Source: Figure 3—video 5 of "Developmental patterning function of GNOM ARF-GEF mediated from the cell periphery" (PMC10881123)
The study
The authors ask where in Arabidopsis thaliana cells GNOM, a regulator of ARF small GTPases needed for developmental patterning, acts, and whether endocytosis and secretion depend on it. They compare it with its close homologue GNL1 and use mutants and fluorescent reporters.

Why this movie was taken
It is part of a test of clathrin-mediated endocytosis in plants without GNOM. It shows the epidermis of the middle region (corresponding to the hypocotyl) of a dark-grown gn null mutant seedling (gn-s, SALK_103014) expressing CLC2-GFP, which labels a clathrin light chain of the clathrin coat. A wild-type CLC2-GFP movie is the companion control. Single greyscale panel, GFP only, by TIRF microscopy, which images the plasma membrane and the cytosol just beneath it. One frame per second, 200 ms exposure; the printed clock (min:s) runs from 00:01 to 01:40. Scale bar 10 µm.

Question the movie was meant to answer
How are CLC2-GFP foci distributed at the cell surface, and how do they behave over time, when GNOM is absent?

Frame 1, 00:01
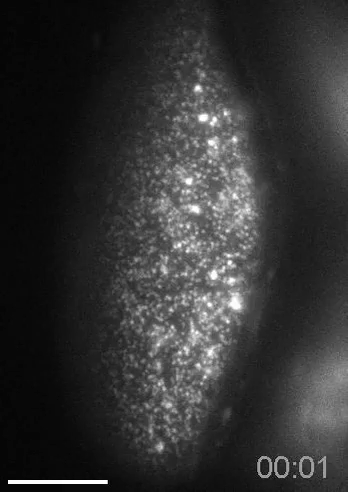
This epidermal cell of a gnom null seedling still assembles abundant clathrin structures at its surface. CLC2-GFP, a clathrin light chain, marks hundreds of small, closely packed foci across the membrane lying against the coverslip, most of them probably clathrin-coated pits at different stages of growth. In plant cells generally, adaptors such as AP-2 and the TPLATE complex gather cargo and recruit clathrin triskelia. The coat grows as the membrane bends against turgor, the vesicle pinches off and uncoats, and a focus therefore brightens and vanishes over tens of seconds.

CLC2 also coats the trans-Golgi network/early endosome, so the few larger, much brighter bodies are probably such compartments close beneath the membrane. The diffuse haze between foci fits cytosolic clathrin plus out-of-focus light.

GNOM activates ARF GTPases, which recruit coat proteins to membranes. The test is whether surface clathrin still forms and turns over without it. Foci are spread over the whole contact patch, unevenly bright but with no large bare region; the fading margins are probably where the bulging cell curves out of TIRF range. So GNOM is not strictly required to place clathrin at the membrane. Whether these coats are dynamic, or match wild type in density, one frame cannot say.

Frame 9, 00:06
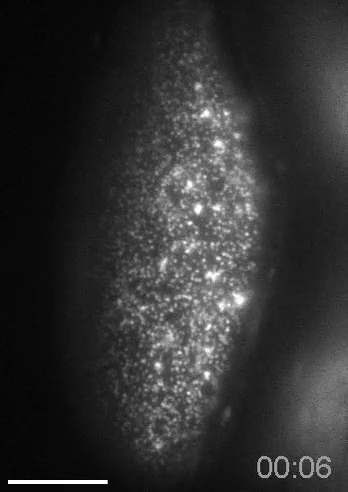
Over these five seconds the large clathrin-bearing bodies change more clearly than the surface coats. Two bright bodies emerge in the lower part of the cell within about three seconds and then stay nearly in place. That is probably too fast for coat assembly at a pit, so trans-Golgi network/early endosomes moving into the TIRF layer is likelier. Other bodies shift by under a micrometre. One near the middle becomes two-lobed, then irregular and dimmer, and the brightest, at the cell margin, gains a companion. These could be membranes remodelling or separate compartments passing, but either way the clathrin-bearing endomembranes remain mobile without GNOM.

The small foci stay densely and widely spread. Some, including a short row near the middle, hold position across several seconds, as expected for coats anchored at the plasma membrane; others vary in brightness. In other plant studies coats last tens of seconds, so this interval is too short to judge their turnover.

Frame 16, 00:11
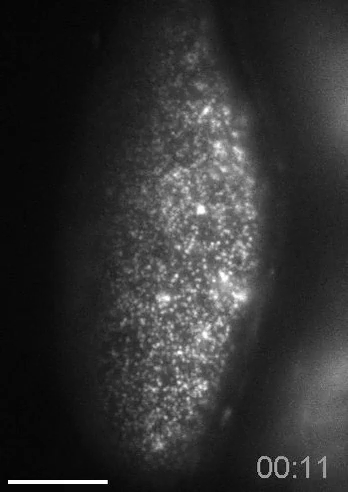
The large clathrin-bearing bodies keep passing through the thin layer beneath the membrane. The two that emerged in the lower part of the cell have faded from view by 00:11, after only several seconds, and others toward the upper end also dim or vanish while new ones appear near the middle. Such short visits support trans-Golgi network/early endosomes, probably carried by actomyosin-driven streaming, over long-lived surface coats. The upper end also softens overall, so a slight focus change may exaggerate the losses there. One body near the middle stays bright and almost still, so mobility differs between compartments.

Beside the brightest body at the cell margin, its companion opens into a ring about 1.5 µm across at 00:09–00:10, then loses that outline. This could be a curved compartment turning, or several small ones clustered.

The surface coats remain dense, and the short row near the middle is still recognisable, consistent with plasma-membrane anchoring without GNOM. Their full lifetimes remain unmeasured.

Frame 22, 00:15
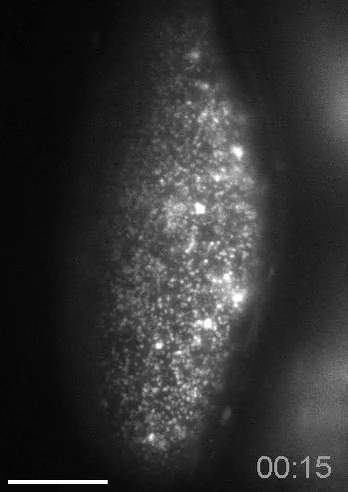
The clathrin-bearing endomembranes keep exchanging beneath the membrane while the surface coats stay put. The two-lobed body near the middle is still there at 00:12 but gone by 00:13. Toward the lower margin a compact bright body stands at 00:12 and then stays almost still through 00:15. It is probably the neighbour that was creeping along this flank from 00:09, covering nearly 2 µm in three seconds with its longest step, about 1 µm, just before the stop. Such arrest after a run fits trans-Golgi network/early endosomes alternating between actomyosin-driven transport and pausing. A new bright body also emerges at the upper margin at 00:13–00:14, and a smaller one in the lower half at 00:14.

The group at the cell margin spreads into an irregular, branched patch by 00:13–00:14, then leaves one dominant body by 00:15. Separate compartments shifting past each other could explain this as well as membrane remodelling. The stationary body near the middle persists, perhaps tethered.

Foci in the short row keep their places, so these coats have now lasted ten seconds or more without GNOM. That suits plasma-membrane anchoring, but does not show that they complete internalisation.

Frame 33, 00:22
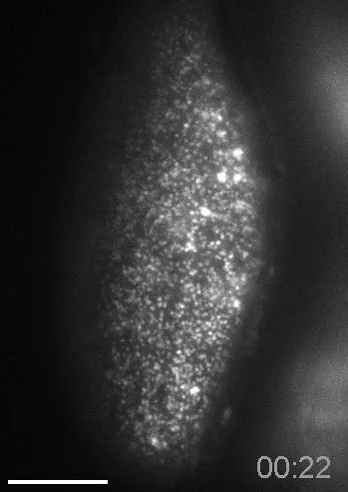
The surface coats come through this interval as a dense, widespread field, so clathrin stays at the plasma membrane without GNOM. The near-total loss of foci at 00:16–00:17 is a focus slip, because the whole cell blurs at once, not synchronous uncoating. Foci re-sharpen by 00:21–00:22, even at the upper end, so their apparent increase there cannot be read as new assembly. Individual lifetimes cannot be followed safely across the gap.

The clathrin-bearing endomembranes do rearrange. The compact body near the lower margin, paused since 00:12, fades by 00:21, a smaller one nearby goes by 00:19, and the marginal patch shrinks to one small body. Because these losses accompany sharpening coats, blur cannot explain them; trans-Golgi network/early endosomes probably left the TIRF layer, though a slightly shallower focal plane could contribute. Two bright bodies gather toward the upper margin by 00:21, and another brightens near the lower end by 00:22. The central body persists, shifting only about half a micrometre, which still suggests tethering.

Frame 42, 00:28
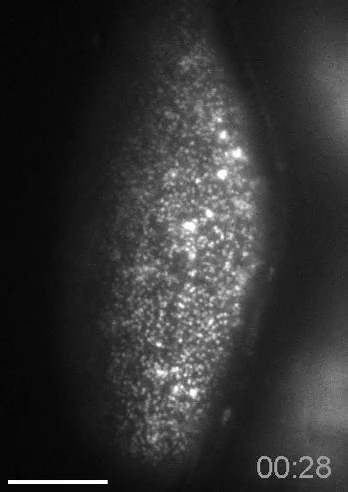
The clathrin-bearing endomembranes keep entering and leaving the zone beneath the membrane, now mostly by arrival. About 2 µm from the persistent central body, a second one appears at 00:24, enlarges by 00:25, and then holds position through 00:28. The central body keeps its place and brightness as this happens, so a trans-Golgi network/early endosome rising from deeper cytoplasm and pausing is likelier than fission of its neighbour. Near the lower end, one body joins a stationary one by about 00:26 and another appears at 00:28. At the upper margin, one of a close trio vanishes within a second while another body nearby gradually brightens.

The surface coats remain dense. With focus fairly stable, a short file of foci in the lower half stays recognisable from 00:22 to about 00:27, while other foci change in brightness. This supports membrane-anchored coats without GNOM, but five seconds is too short to show whether any pit completes internalisation.

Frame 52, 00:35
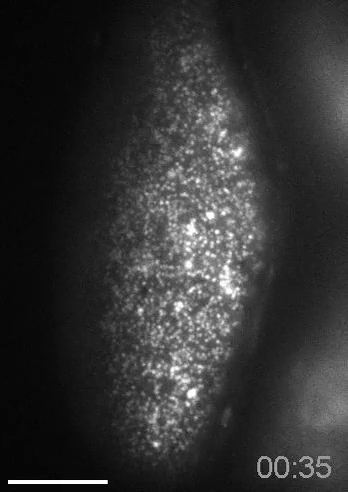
The newer of the two central clathrin-bearing bodies, the one that appeared at 00:24, changes shape while the long-lived one holds. The newer body stays compact and bright until 00:31, dims by 00:33 and is an irregular group of smaller spots by 00:35. The long-lived body, about 2 µm away, stays compact and bright, so the loss is local rather than a focus effect. This trans-Golgi network/early endosome may have fragmented, or partly left the TIRF layer.

Meanwhile, at the adjacent flank, CLC2-GFP gathers from a diffuse patch at 00:31–00:33 into a branched cluster about 3 µm long by 00:35. Compartments rising from deeper cytoplasm and crowding there is likelier than synchronous pit assembly, though sharper focus at 00:35 adds contrast.

The surface coats remain dense. Of two neighbouring foci below the middle, both visible since 00:28, one holds its place and brightness through 00:35, as an anchored coat would. The other holds until 00:34, then a larger irregular body covers its site within a second, probably an endomembrane passing under it. These foci are therefore stable over seven seconds without GNOM, but show neither assembly nor release.

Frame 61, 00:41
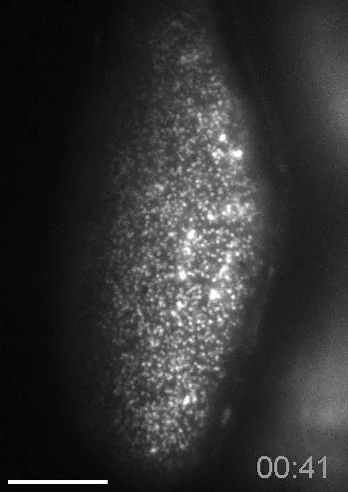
The clathrin-bearing endomembranes regroup within seconds while the surface coats stay dense. The newer central body, irregular at 00:35, is one compact bright body by 00:37 and persists to 00:41. My suggestion that it fragmented therefore looks unlikely; a passing shape change, partial exit from the TIRF layer or brief crowding fits better. The long-lived body beside it, in place since the movie began, shrinks by 00:41.

The flank cluster breaks into scattered spots by 00:37, too quickly for coat growth and supporting a temporary gathering of trans-Golgi network/early endosomes. A compact body stands beside that site at 00:39, is slightly farther toward the lower end at 00:40 and about 1.6 µm from its start at 00:41. One compartment in transit at roughly 0.8 µm per second explains these even steps best. A curved cluster also appears farther up this flank. Below the centre, a body seems to shift about 1 µm toward a line of clathrin signal and then pauses there, possibly guided by a cortical actin track.

Coats still populate the membrane without GNOM, but no complete pit lifetime can be followed in six seconds.

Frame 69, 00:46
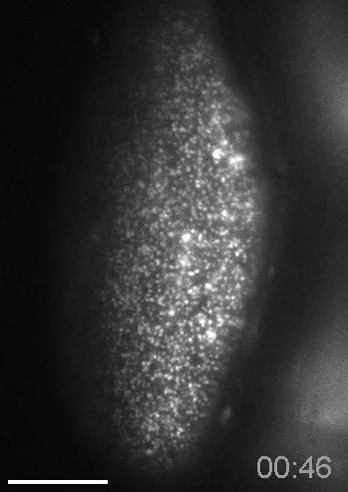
The clathrin-bearing endomembranes keep moving and turning over beneath a surface coat population that stays dense. The compact body beside the flank probably speeds up: at 00:42 a dimmer crescent lies about 1.4 µm farther along its line toward the lower end, and at 00:43 only a small spot another 1.4 µm on. This suggests a trans-Golgi network/early endosome running while sinking out of the TIRF layer. A cluster of bright spots then builds from 00:44 to 00:46 in the same direction, perhaps where it was heading.

The long-lived body near the middle shrinks further and is lost after 00:44, having stayed since 00:01 while drifting about 1.5 µm. Any tethering was therefore long but not permanent. The newer central body loosens at 00:43, elongates, and is compact again by 00:46, repeating its earlier cycle, which favours a pliable compartment, or several jostling ones, over fragmentation. A body just beyond it brightens at 00:43–00:44 and spreads into haze by 00:46. The one paused below the centre fades by 00:44, and one near the lower end by 00:46.

A close pair of foci below the centre holds position from 00:44 to 00:46, as anchored coats would, but this is too short to show that a pit completes internalisation without GNOM.

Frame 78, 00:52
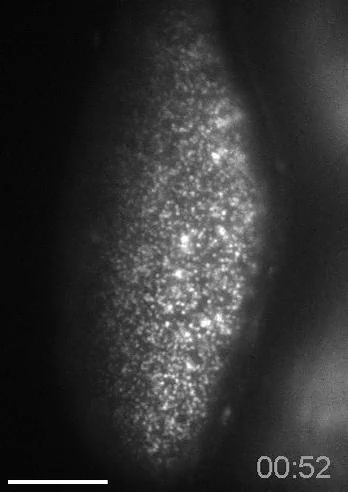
The clathrin-bearing endomembranes keep replacing one another at the lower flank while a few sites hold them. The cluster that built there dims by 00:47 and has dispersed by 00:48. A compact body appears nearby for about a second at 00:49, then two brighter bodies settle close to the old site from 00:50 to 00:52. Arrivals this fast fit trans-Golgi network/early endosomes delivered by streaming rather than pits growing coats.

The haze beyond the remaining central body shifts about 1 µm farther away as it condenses, becoming a compact body 3–4 µm from it by 00:49, and then stays nearly still. This looks like the compartment that spread at 00:45–00:46, relocating and re-forming. The central body extends an irregular tail by 00:52, another shape change without loss. Near the upper margin, one of two bright bodies fades by 00:50 while its partner persists, and an elongated signal emerges farther up by 00:51.

The surface coats remain dense without GNOM. A short row near the lower end holds its pattern from 00:46 to about 00:50, again supporting anchoring; softer focus by 00:52 prevents judging whether those coats then disassemble.

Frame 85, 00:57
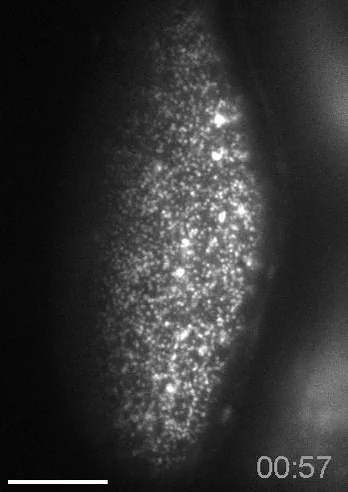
A clathrin-bearing compartment at the lower flank switches from near-pause to directed travel. It creeps until 00:54, then moves about 1 µm per second toward the lower end between 00:55 and 00:57, ending nearly 3 µm from its start and dimmer. This pause-then-run pattern fits a trans-Golgi network/early endosome engaging actomyosin-driven transport, though neither actin nor myosin is labelled. A small focus about 4 µm away stays put from 00:52 to 00:57, as an anchored surface coat would.

Other compartments arrive or leave abruptly. One near the lower end is bright at 00:53 and gone by 00:54, and another appears there at 00:57. At the upper margin, the elongated signal gives way to a compact body by 00:53–00:54, which then holds. The central body shrinks by 00:57, while the body that condensed near it stays still.

Surface coats remain dense without GNOM; refocusing sharpens them from 00:54, so brightening there is not evidence of assembly.

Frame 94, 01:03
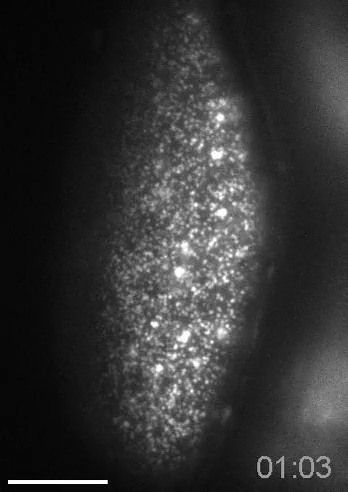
The clathrin-bearing endomembranes switch between running and pausing. The compartment that ran along the lower flank, followed here as its probable continuation, advances about 1.5 µm more until 00:59, then stops by 01:01 and stays put. Higher on this flank, another body moves about 1 µm per second past a stationary neighbour, without visibly merging, and is lost by 01:01. Two adjacent compartments behaving so differently suggests individual attachment to cytoskeletal tracks or tethers rather than bulk flow. Near the lower end, a body shifts about 1 µm by 00:58, elongates, then creeps and rounds up by 01:03.

The central body nearly dissolves by 01:01 and partly returns, while its neighbour stays bright.

The small focus I called an anchored coat keeps its exact place and brightness until 00:59, dims slightly at 01:00 and is gone by 01:01. It had then stayed for at least thirteen seconds, so a steady residence with an abrupt end is what vesicle release would look like, although leaving the TIRF layer would look the same. A bright spot appears about 1.3 µm away in that second. A jump by a small endomembrane is possible, but a fainter focus was already there at 00:59. Surface coats otherwise remain dense without GNOM.

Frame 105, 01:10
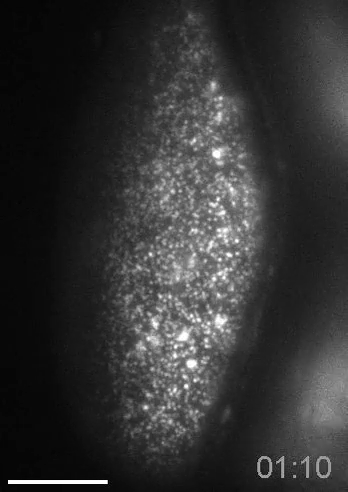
Two long-held clathrin-bearing endomembranes leave the zone beneath the membrane. The central body elongates and dims by 01:05 and fades by 01:06. Its bright neighbour grows a tail at 01:06, breaks into a loose patch by 01:07, and leaves only a diffuse haze by 01:09–01:10. Sharp coats remain around them, so focus alone cannot explain the loss. Sinking into deeper cytoplasm fits the haze, though dispersal or clathrin release remains possible. The central body had stayed about 40 seconds since 00:24, drifting about 3 µm, and its neighbour about 17, so any tethering was prolonged, loose and reversible.

Other trans-Golgi network/early endosomes behave independently: two are lost within a second of 01:03, and one at the upper margin elongates from 01:08 and dims by 01:10 beside a persistent partner. Faint signal gathers about 3 µm farther up that margin from 01:08. In the lower half, one body brightens by 01:06 and stays, while the flank body loosens and then condenses about 1 µm away by 01:10, when new clusters also gather opposite it.

The surface coats remain dense without GNOM, but no complete pit lifetime can be followed in seven seconds.

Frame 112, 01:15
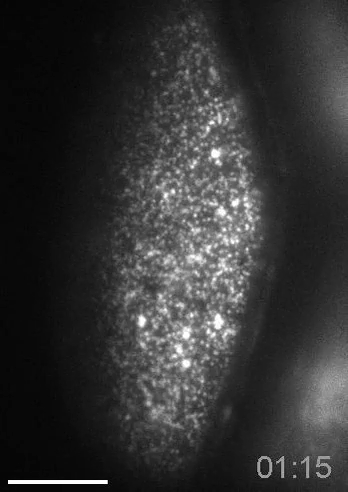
The clathrin-bearing endomembranes gather at one site and leave another, while the surface coats stay dense without GNOM. In the lower half, on the side away from the flank body, the loose clusters of 01:10 form a diffuse streak about 3 µm long at 01:11. A compact body stands there by 01:13, brightens by 01:14 and then nearly stops. Condensation of one spread-out trans-Golgi network/early endosome could explain this, as could one compartment rising while others leave; pit assembly is unlikely to build so large a structure so quickly.

The flank body elongates but holds its site, and two compartments near the midline below it also persist. Higher on that flank another appears by 01:13 and stays. At the upper margin, the dimming body is gone by 01:12. About 3 µm farther up, the faint signal becomes a bright body at 01:11 and fades by 01:15. This is a different compartment visiting a new site, and its long-held partner below does not move.

Where the central bodies left haze, a small cluster forms by 01:14, which fits partial return from deeper cytoplasm. A focus change at 01:14 prevents judging coat turnover.

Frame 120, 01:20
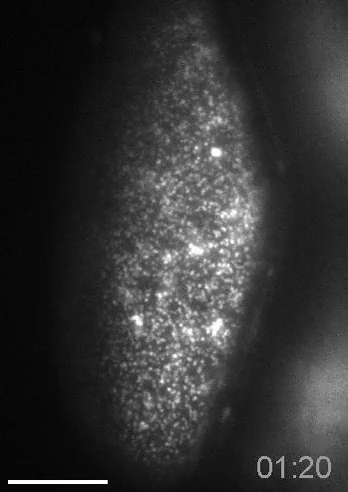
The clathrin-bearing endomembranes regroup again, supporting the return I suggested near the middle. The loose cluster there brightens by 01:17, spreads at 01:18, and becomes a bright, elongated body by 01:20. One trans-Golgi network/early endosome re-entering the TIRF layer, or several crowding together, fits this better than a pit growing its coat.

In the lower half, two bodies close to the cell's midline are gone by 01:17, within two seconds. The coats sharpen there at the same time, so blur did not hide them, though a shallower focal plane may contribute. A third nearby persists, then breaks into dimmer spots by 01:20. The flank body broadens into an irregular cluster by 01:19–01:20. Its opposite counterpart changes outline but stays within about half a micrometre, and the upper-margin body barely moves, suggesting individual holding.

Surface coats remain dense without GNOM and are now sharpest at the lower end. The softer upper end reflects focus, not coat loss, and coat lifetimes remain unresolved.

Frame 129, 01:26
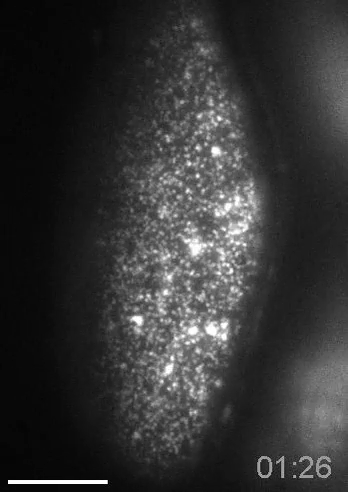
The clathrin-bearing endomembranes divide their signal at one site and appear abruptly at others, while some hold still. The irregular flank body broadens by 01:23 and by 01:26 is two adjoining bodies. Beside it, roughly 2 µm toward the midline, a small spot seen from 01:23 blurs at 01:25 and is compact and bright by 01:26. Separation of a clustered trans-Golgi network/early endosome, or neighbours rising into the TIRF layer, could explain this; fission is not resolved. Farther toward the lower end, an elongated body emerges within a second at 01:26, too fast for pit growth.

Along the midline, a file of clathrin signal brightens into a small elongated body by 01:22–01:23, then dims, possibly marking a cortical track. The returned central body contracts by 01:22–01:23 and spreads again by 01:25, while the upper-margin and opposite-flank bodies stay put.

Surface coats remain dense without GNOM. Their sharpening in the upper half at 01:26 is refocusing, not assembly.

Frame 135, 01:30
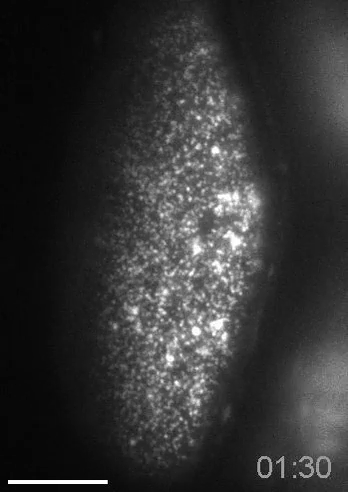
The clathrin-bearing endomembranes come together at some sites and disperse at others, while the surface coats stay dense without GNOM. The strongest gathering is at the upper flank, where bright bodies crowd within about 4 µm and the signal by 01:30 is about a sixth higher than ten seconds before. At the lower flank, the two adjoining bodies join into one irregular cluster by 01:27–01:28 and a single tapering body by 01:30. Their separation was therefore transient, which favours jostling trans-Golgi network/early endosomes, or one pliable compartment, over fission. Beside them the midline body stays put and rounds up. The opposite-flank body, long held, dims from 01:27 and is a few loose spots by 01:29. Toward the lower end, the elongated body dims, then a compact one stands about 1 µm away by 01:29.

Between the two gatherings on this flank, scattered signal becomes a bright body within a second at 01:30, too fast for pit growth, while the central body dims. Beside the central body a gap about 1.5 µm wide, nearly free of foci and haze, becomes clearly outlined by 01:29–01:30 after darkening gradually over several seconds. An organelle pressing up probably excludes cytosolic clathrin there, but that alone would not remove surface coats; local membrane lifting is possible.

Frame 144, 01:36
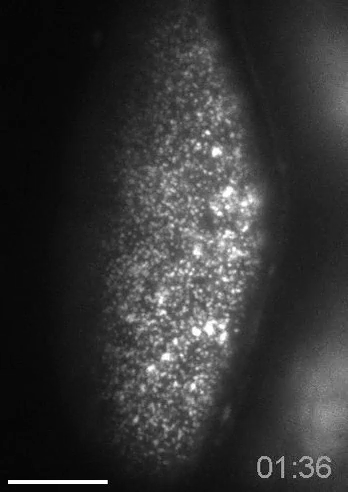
The clathrin-bearing endomembranes crowd at two places along the flank without visibly merging. At the upper flank the crowd reaches its brightest at 01:32–01:34, with an elongated mass about 2 µm long and a second one at the cell edge, then starts to thin by 01:36. At the lower flank the tapering body broadens by 01:33, then shifts nearly 1 µm toward the stationary midline body. By 01:36 they lie just over 1 µm apart, with smaller spots behind. This fits one trans-Golgi network/early endosome moving toward a tethered neighbour, though reshaping of a cluster is possible. Toward the lower end, a second body appears within a second at 01:33, about 2 µm from a steady one, shifts about 1 µm at 01:34 and is back by 01:36. Between the crowds, the body that emerged at 01:30 disperses by about 01:34, while the upper-margin body stays put.

The gap persists in place and becomes slightly shallower by 01:36. In the lower half, clathrin signal briefly curves around another dim patch at 01:33–01:34, which refills within about two seconds. Such speed favours a passing organelle or brief membrane lifting over coats disassembling and reforming.

Surface coats remain dense without GNOM; softening at the upper end is focus.

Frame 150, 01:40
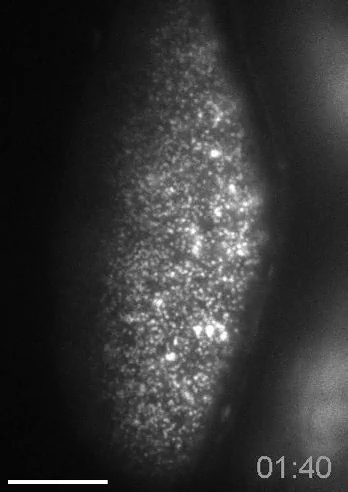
The clathrin-bearing endomembranes end the movie still regrouping, with surface coats dense and widespread without GNOM. At the lower flank, the two crowded bodies nearly touch at 01:39 but are distinct again at 01:40, so contact between these probable trans-Golgi network/early endosomes did not lead to visible fusion. The upper-flank crowd thins further. Toward the lower end, one of the paired bodies fades by 01:38 while its partner persists, drifting under half a micrometre. On the opposite side of the lower half, a body appears at 01:37 and is gone within a second, as expected of a brief entry into the TIRF layer.

Near the middle, new clathrin signal gathers about 2 µm from the central body, toward the upper end, from 01:37, and a loose chain links the two by 01:39–01:40. The neighbouring gap stays open but fills slightly, as if an organelle pressed there were easing away.

Across 100 seconds the surface foci also renew themselves. Beyond chance, about a quarter of sites still hold a focus after ten seconds and under a tenth after twenty, while their number stays level, so coats keep appearing and disappearing without GNOM. Whether each ends in internalisation, and whether the pace is normal, needs cargo and several cells.

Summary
In plant cells generally, adaptors recruit clathrin to the plasma membrane, where coats grow, vesicles pinch off and coats are shed over tens of seconds; clathrin-coated endocytic events last about 33 s in wild-type hypocotyl [PMC7012609]. Clathrin also coats the trans-Golgi network/early endosome. This gnom null cell maintains both probable populations. From 00:01 to 01:40, hundreds of small CLC2-GFP foci cover the membrane at the coverslip. Some hold their exact place for 10 s or more (00:01–00:15, 00:28–00:37, 00:47–01:00), as anchored coats would, yet the pattern as a whole is renewed within 20–30 s. The near-total loss at 00:16–00:17 is a focus slip.

The larger bodies, probably trans-Golgi network/early endosomes, appear or vanish within 1–3 s, pause, and sometimes run at about 1 µm per second (00:39–00:42, 00:55–00:57), probably by actomyosin transport. Two central bodies overlap in time, one from 00:01 to 00:44 and one from 00:24 to 01:05; each lasts just over 40 s and drifts 1.5–3 µm. Signal returns near there by 01:20. Bodies crowd at the upper flank (peak 01:32–01:34) and lower flank (01:36–01:40) without visible fusion. Membrane coats therefore form a standing but renewing population over a mobile endomembrane system.

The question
Distribution is clear: without GNOM, CLC2-GFP foci remain dense and widespread, about 1.3 per µm², unevenly bright and mixed with fewer large bodies. The same detection gives about 1.2 per µm² in the companion wild-type cell. The faint margins and ends reflect cell curvature and focus.

Behaviour is dynamic. Beyond chance, about half of the sites still hold a focus after 5 s, a quarter after 10 s and under a tenth after 20 s, while the number of foci stays level. Coats thus appear and disappear without GNOM. In the wild-type movie the same measure falls to about a quarter in 5 s and a tenth in 10 s, so foci in this mutant cell seem to persist roughly twice as long. That is one cell each, with different noise and focus, so slower turnover is only a hint. GNOM is not strictly required for clathrin at the cell surface or for its turnover; normal lifetimes and completed internalisation cannot be claimed from this movie.

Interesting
1. Some clathrin-bearing compartments are held while others run. An upper-margin body stays within about 0.8 µm from 00:45 to 01:40, and each central body lasts over 40 s with slow drift. Cortical actin or membrane contact sites could tether them. Holding is fairly certain, although replacement by another body is possible; the mechanism is a guess. Image CLC2 with VHA-a1, actin and ER markers, then add latrunculin B.

2. A gap about 1.5 µm wide darkens gradually from about 01:22, is deepest near 01:31 and fills slightly by 01:40. An organelle pressing on the membrane, local lifting or a coat-poor domain could cause it. The gap is clear; its cause is uncertain. Image a plasma-membrane marker, plastids and ER together with CLC2.

3. The surface pattern changes more slowly here than in the single wild-type movie. Longer-lived coats without GNOM, fewer brief clathrin visits, or differences in noise and TIRF angle could explain it. The difference between the movies is clear; its biological meaning is unsure. Track CLC2 with TPLATE in several mutant and wild-type cells under matched imaging, with a cargo uptake assay.

